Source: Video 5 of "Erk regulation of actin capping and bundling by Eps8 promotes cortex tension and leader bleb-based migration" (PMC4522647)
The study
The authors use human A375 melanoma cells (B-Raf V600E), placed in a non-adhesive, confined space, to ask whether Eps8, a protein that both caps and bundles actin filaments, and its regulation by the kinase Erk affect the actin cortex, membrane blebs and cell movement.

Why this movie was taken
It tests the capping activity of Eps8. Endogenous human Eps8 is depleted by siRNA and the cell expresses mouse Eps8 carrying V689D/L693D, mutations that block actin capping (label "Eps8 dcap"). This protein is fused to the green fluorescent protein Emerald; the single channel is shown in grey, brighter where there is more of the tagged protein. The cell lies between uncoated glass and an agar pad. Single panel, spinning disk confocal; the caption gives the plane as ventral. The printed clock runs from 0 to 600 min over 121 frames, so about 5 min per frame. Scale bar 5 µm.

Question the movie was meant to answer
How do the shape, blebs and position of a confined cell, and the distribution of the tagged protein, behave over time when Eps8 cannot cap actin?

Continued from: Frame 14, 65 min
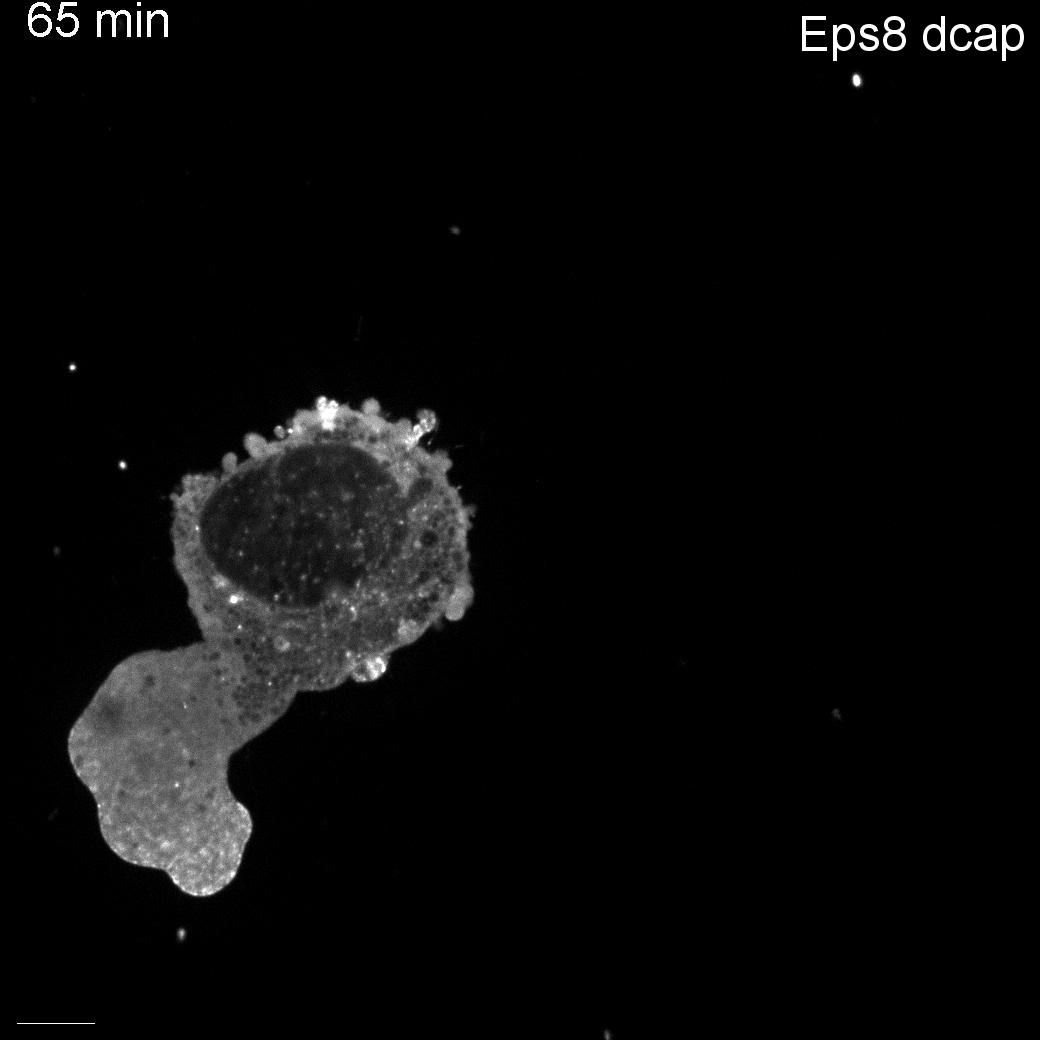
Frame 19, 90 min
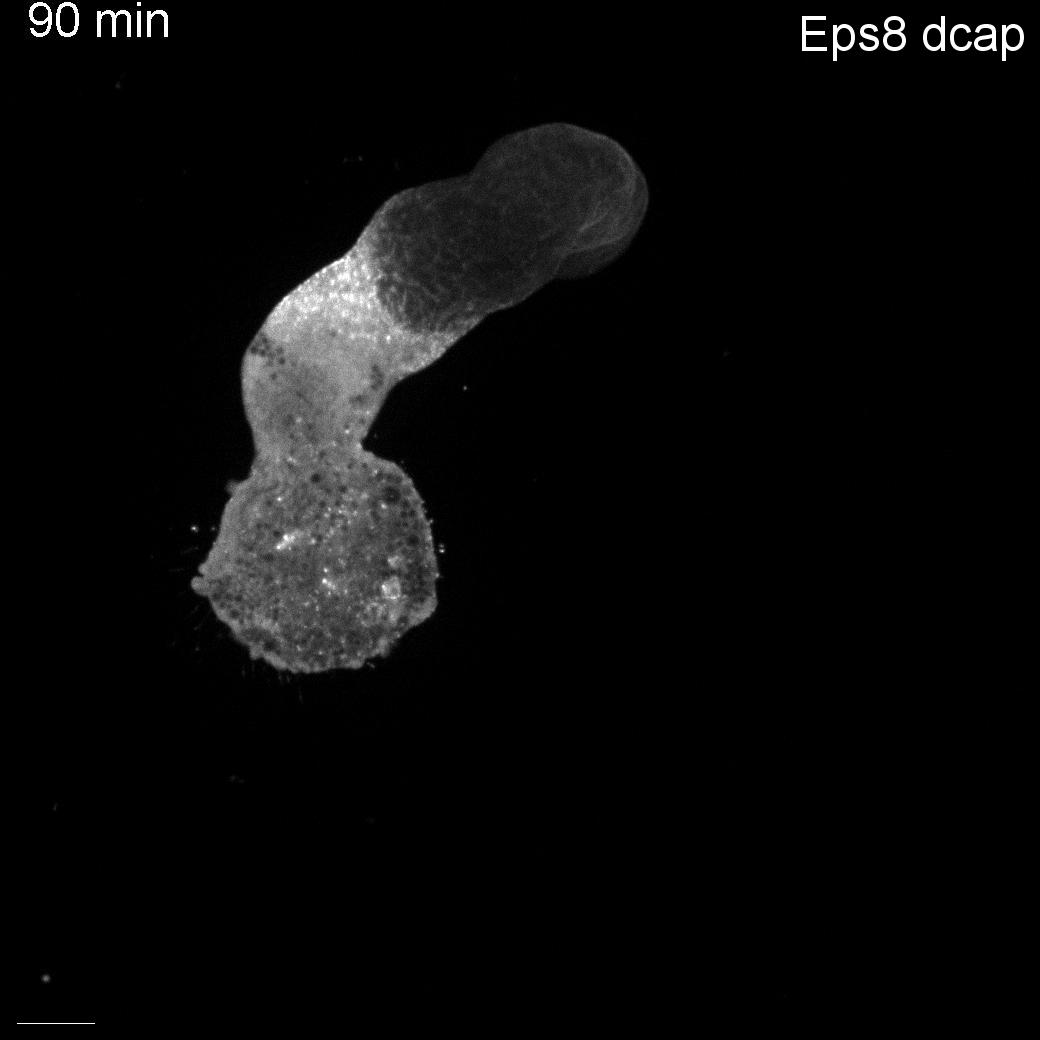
The cell has reversed polarity again, and this time the nucleus seems to go with the outflow. The old bleb first shortened and broadened into a cap that organelles invaded by 75 min, while small blebs lined the nuclear side. At 80 min a bleb opened past the nucleus, opposite the cap; by 85 min it was a long, lobed outlet with the nucleus at its base, though the cap still bulged behind. By 90 min the cap is gone, its margin having drawn back about 5 µm in the last 5 min and about 10 µm since 75 min, with fine threads trailing, and the outlet is about 28 µm long. Contraction of the rear probably drove this flow.

No nucleus remains visible in the body. The dark compartment's rounded rear fits the nucleus, implying a move of about 17 µm in 5 min, though its boundary with the dim bleb ahead is unclear. Why that bleb holds little Eps8 dcap is uncertain: it could be thin, or the nucleus could be restricting exchange. Eps8 dcap forms fine tip arcs, probably cortical layers, and a dense speckled band behind the dark compartment. The clumps stay in the body.

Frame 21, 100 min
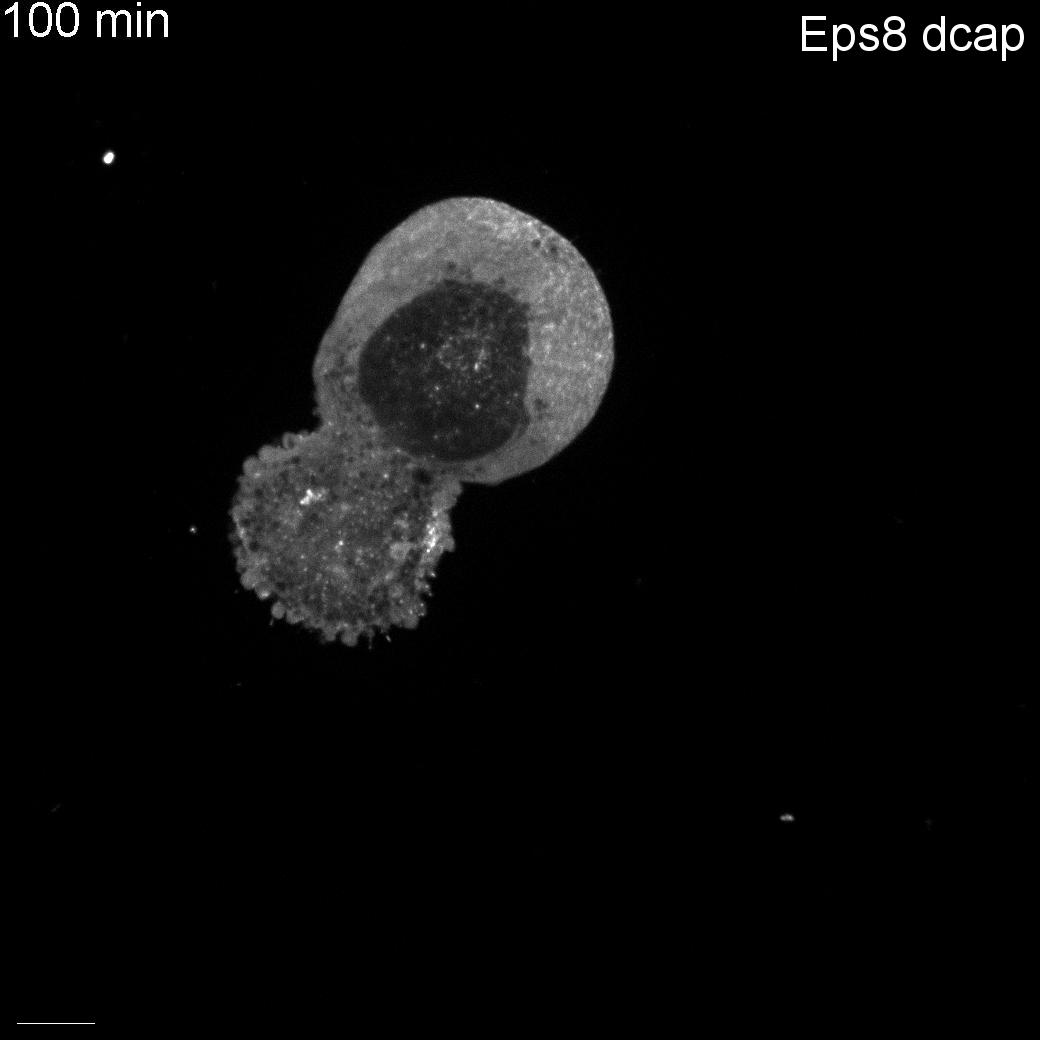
The cell has shortened its 28 µm outlet into one rounded bleb, about 19 µm across, with the nucleus inside just beyond the neck. Nearly all of this happened by 95 min; afterward the bleb mainly rounded up. Its front drew back while the rear of the body advanced only about 2 µm, so cytosol was mostly redistributed within the protrusion.

Eps8 dcap now fills the cytosol ahead of and beside the nucleus. That fits a transient block by the nucleus that has since opened, although the bleb may also have thickened in the imaged plane. If the dark compartment's rear was the nucleus, it then slipped back about 8 µm; this places the nucleus outside the body but leaves the earlier 17 µm jump uncertain.

Roughly 1 µm blebs now stud the body margin, probably because its contracting cortex is failing locally. Eps8 dcap brightens one body flank, and puncta gather toward the bleb's front, probably in rebuilding cortex. The short filaments seen beneath the nucleus at 95 min have largely thinned to puncta.

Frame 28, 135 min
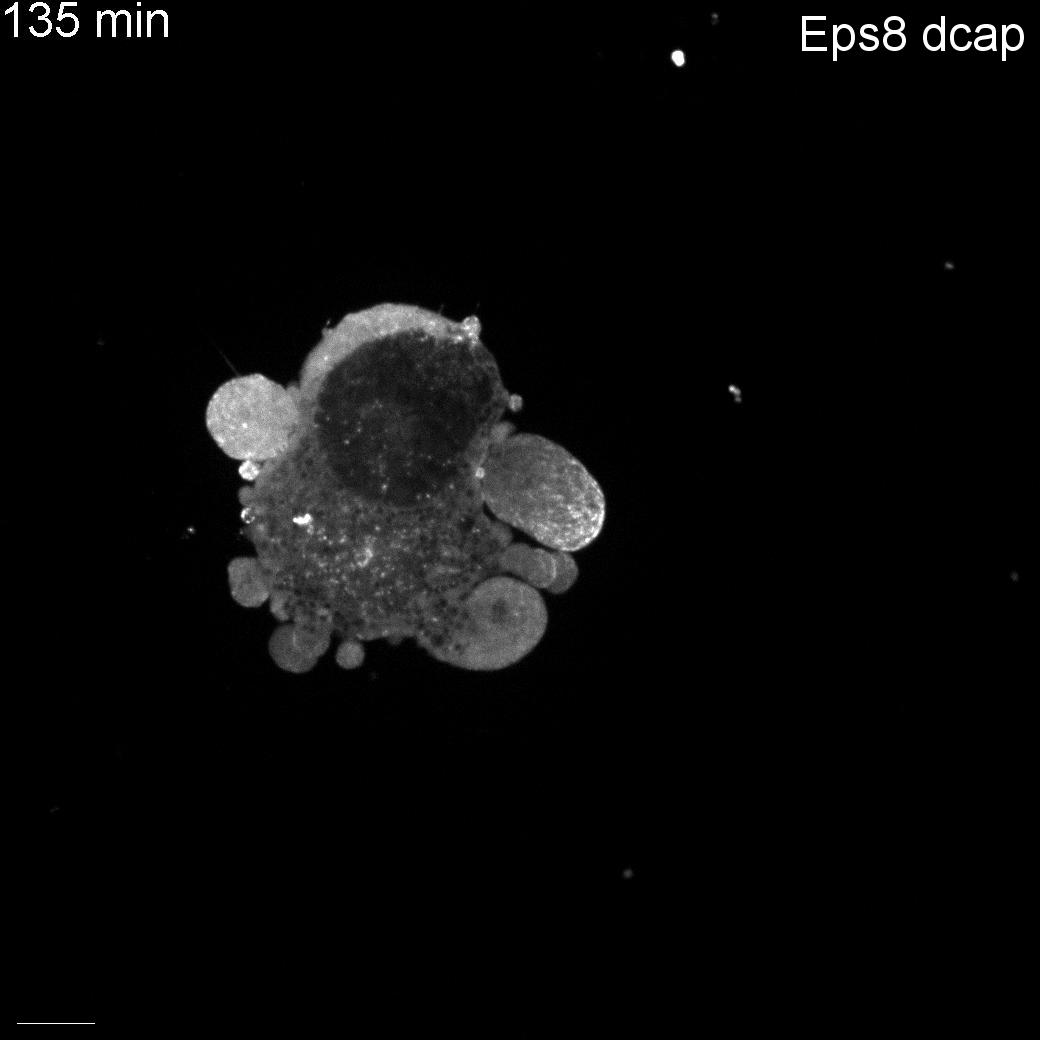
The cell has lost its nucleus-containing bleb and spread its outflow among many blebs. That bleb had not lasted unbroken. Its front drew back about 4 µm by 110 min as blebs opened on the body. By 115 min the nucleus sat back inside the body, with a nucleus-free bleb on a thin neck just beyond it. By 120 min the nucleus had moved about 6 µm into that neck and the outlet was broad again, with only one sizeable body bleb left. This alternation supports outlets sharing one pressurized cytosol.

Eps8 dcap already formed a dense mesh over the stalked bleb at 115 min and around the front at 120 min, so a mesh did not stop more cytosol and the nucleus from entering. It then thinned as the bleb withdrew, fastest after 130 min, which fits rebuilt cortex contracting and then disassembling. By 135 min only a thin cap remains, the neck is gone, and the nucleus is about 4 µm nearer the body than at 100 min. The rear margin barely moved, so the bleb produced little net migration.

New blebs up to about 8 µm long now ring the body, probably taking the displaced cytosol. One already has a dense Eps8 dcap mesh at its tip, while the others are mostly diffuse, so they are probably at different stages of cortex assembly.

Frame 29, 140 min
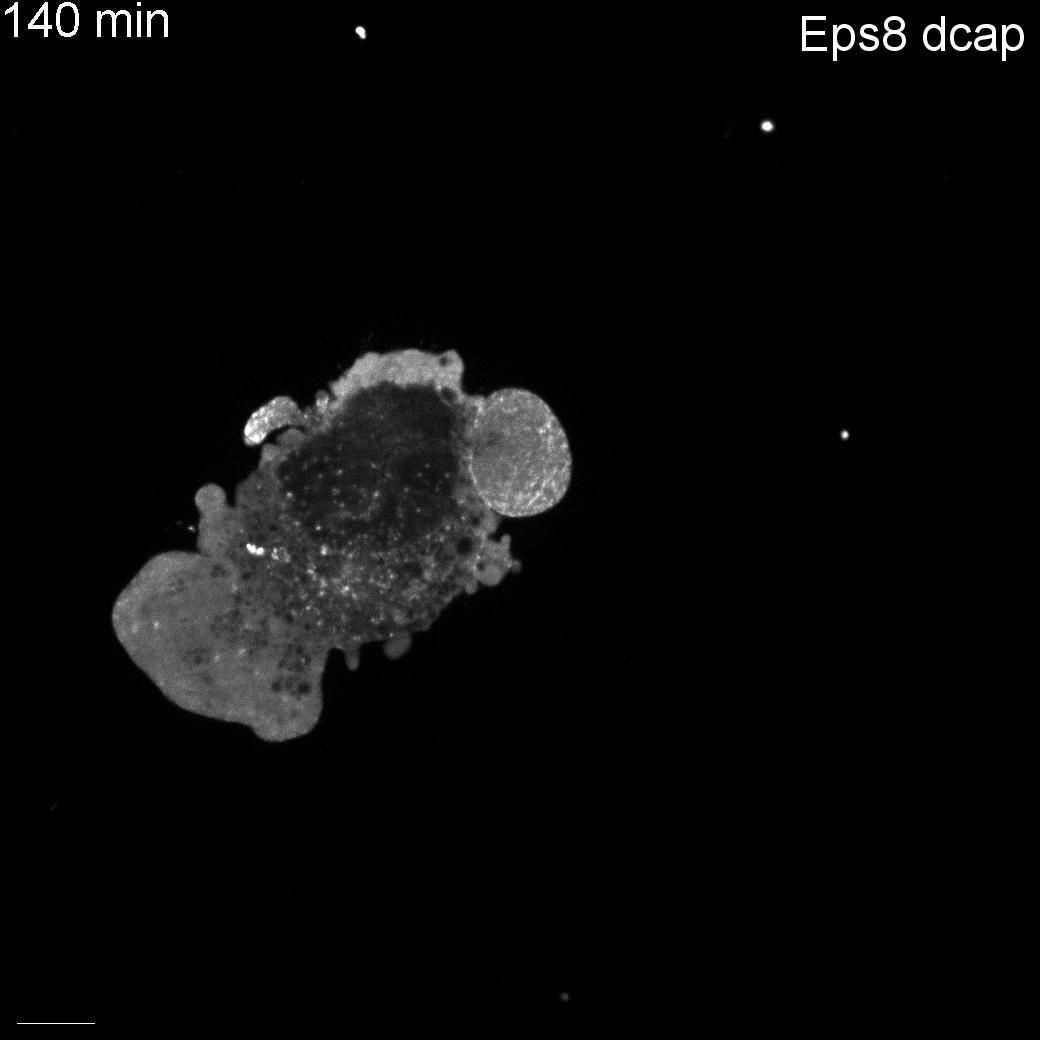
The cell has repolarized, replacing scattered blebs with one dominant outlet beside the body's old rear. A broad bleb extends about 10 µm past the former edge where only small blebs stood, while the 8 µm bleb on the neighbouring flank has emptied. Its cytosol probably helped feed the new outlet. Organelle clusters entered too, suggesting a wide opening or bulk flow.

The nucleus and bright clumps both moved about 3.5 µm toward this bleb, and the nuclear cap's edge withdrew about 3 µm. The body therefore shifted, partly undoing its earlier advance.

Eps8 dcap is mostly diffuse in the new bleb, consistent with little rebuilt cortex. The rounded bleb beside the nucleus collapsed into a small Eps8 dcap-dense crescent, further support for collapse concentrating cortical material. Across the nucleus, the mesh-bearing bleb kept its size but rounded up as its mesh spread from the tip over most of its surface. Cortical enrichment can thus precede retraction by at least 5 min, and probably does not trigger it immediately.

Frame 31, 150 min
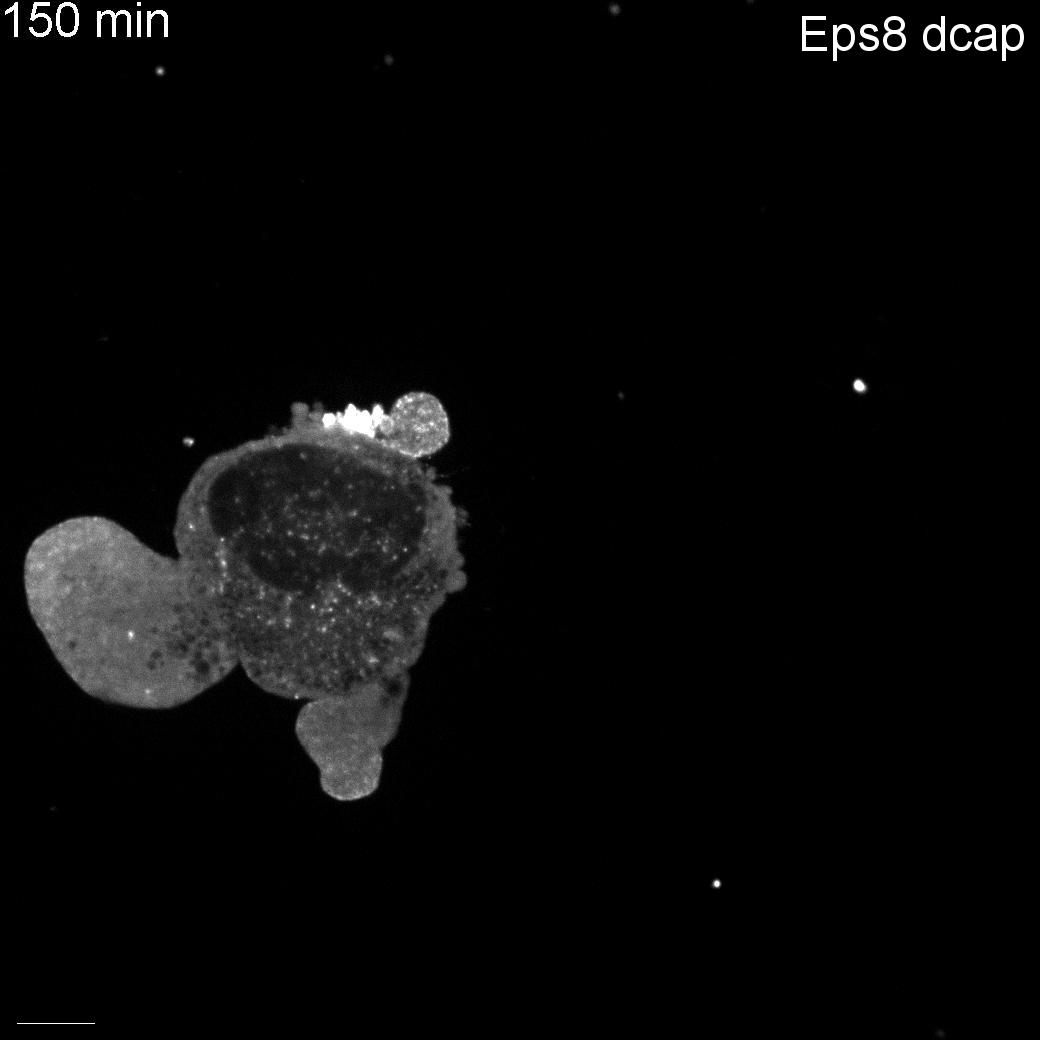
The cell has shifted toward its new outlet. Most of the movement came by 145 min: the nucleus moved about 5 µm, the bleb front a similar distance, and the opposite margin withdrew up to 5 µm. Stationary specks argue against stage drift, so this is real displacement, although the outlet was not a fixed leading edge.

At 145 min the outlet had become a stalked lobe, crossed by an Eps8 dcap line that probably marks older cortex, with a rounded bleb beside it. By 150 min one mostly diffuse bleb, about 13 µm across, replaced both; cytosol probably drained from the rounded bleb through the shared body. Two blebs on the neighbouring flank became one lobed outlet with a patchy Eps8 dcap rim.

At the withdrawing nuclear margin, the cap and crescent gave way to a very bright cluster, consistent with collapsed cortex. The mesh-bearing bleb, or its replacement, was diffuse at 145 min, then shrank to 4 µm as mesh returned, again linking enrichment with retraction. The old rod clumps dispersed or left focus.

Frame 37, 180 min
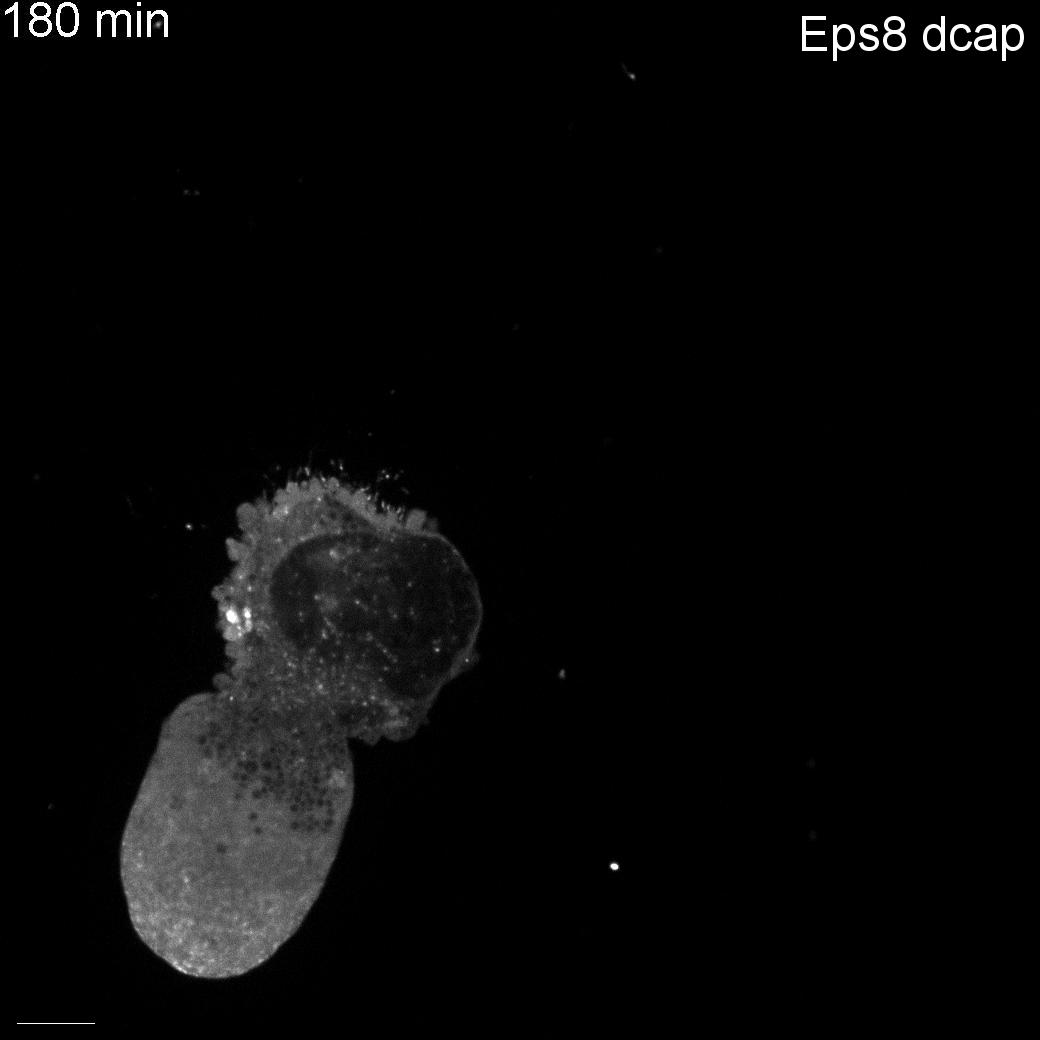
The cell has again pooled its competing outlets into one dominant bleb. The old bleb emptied by 160 min as a curved outlet opened on the opposite flank; by 170 min that outlet was becoming a cap around the nucleus, and another bleb opened at the body's base. By 175 min the cap and side blebs were gone and a two-lobed outlet ran about 21 µm. Since then it has merged into one bleb about 14 µm wide, its tip drawing back roughly 4 µm, as earlier outlets did.

The nucleus moved about 7 µm overall, first toward the opposite flank, then toward the new base, but under 1 µm after 175 min. The rear withdrew about 3 µm, with fine threads and small blebs, probably contracting cortex.

Eps8 dcap forms a dense speckled mesh at the tip, less concentrated than at 175 min. The mesh-bearing bleb brightened, then fragmented by 165 min, and collapsed side blebs left a bright clump, again supporting concentration during collapse.

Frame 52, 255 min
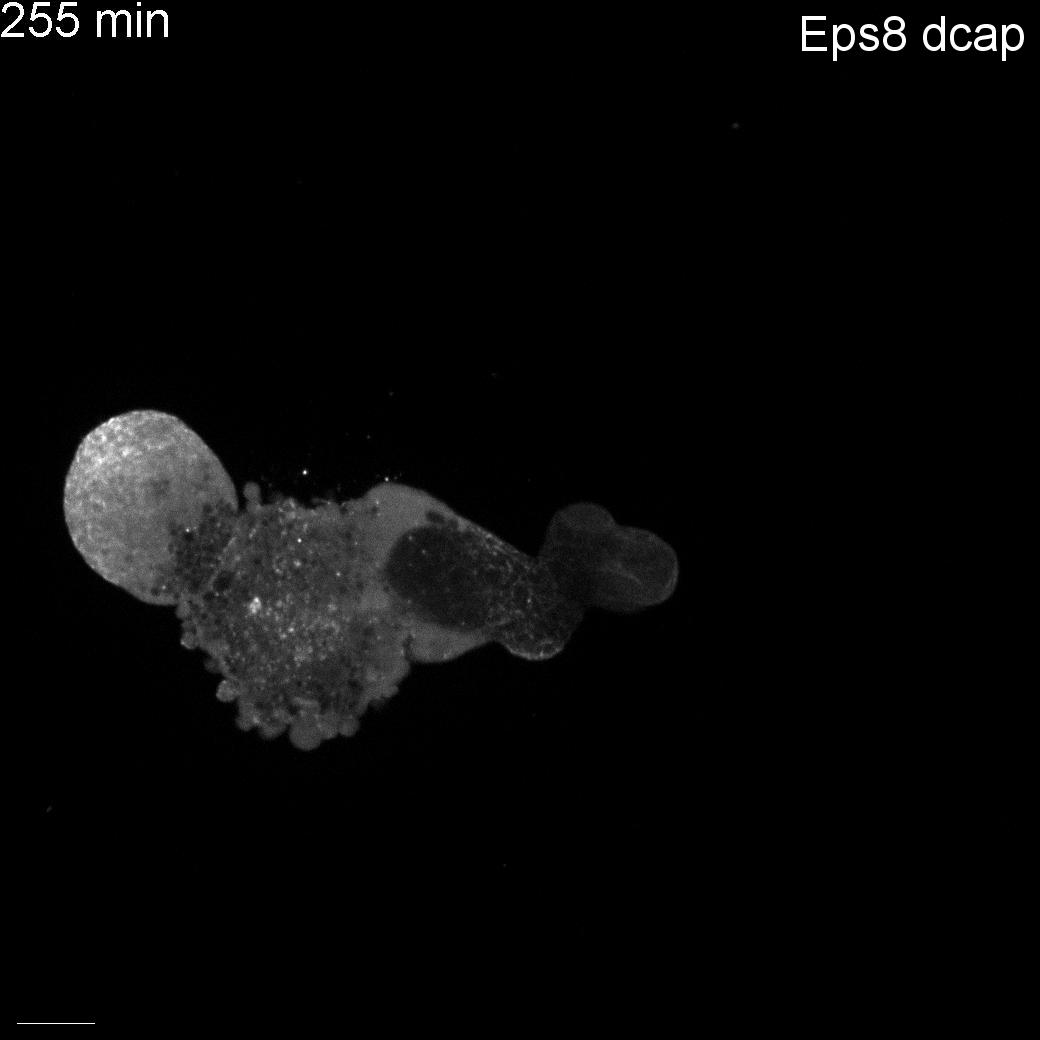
The cell again failed to hold one leading edge and now blebs toward opposite ends. Its old outlet swung sideways by 190 min or was replaced, spread along the nuclear flank, then narrowed to a lobed protrusion with a dense Eps8 dcap tip by 205 min. That end, or a successor, was a small bright bleb at 220 min, stretched to about 9 µm at 225 min while still dense but narrower, re-rounded by 230 min and was gone by 235 min. Enrichment therefore preceded its loss, but lasted about 25 min and allowed one re-extension.

Displaced cytosol probably fed new lobes across the body, which became one outlet about 17 µm long by 225 min. That site stayed open through 255 min, rounding, splitting into two blebs at 235 min and lengthening again at 250 min, as Eps8 dcap gathered distally in probable new cortex.

The nucleus followed the flank outlet by 195 min and then drifted back. After 240 min it moved roughly 6 µm into an outlet on the other side. Its dark profile narrowed greatly, consistent with squeezing, though part may lie out of plane. The lobed bleb beyond is again dim, strengthening the idea that the nucleus plugs exchange, although thinness remains possible. Eps8 dcap filaments and puncta mark the constricted region, probably cortex. The body barely moved overall, so competing outlets gave little migration.

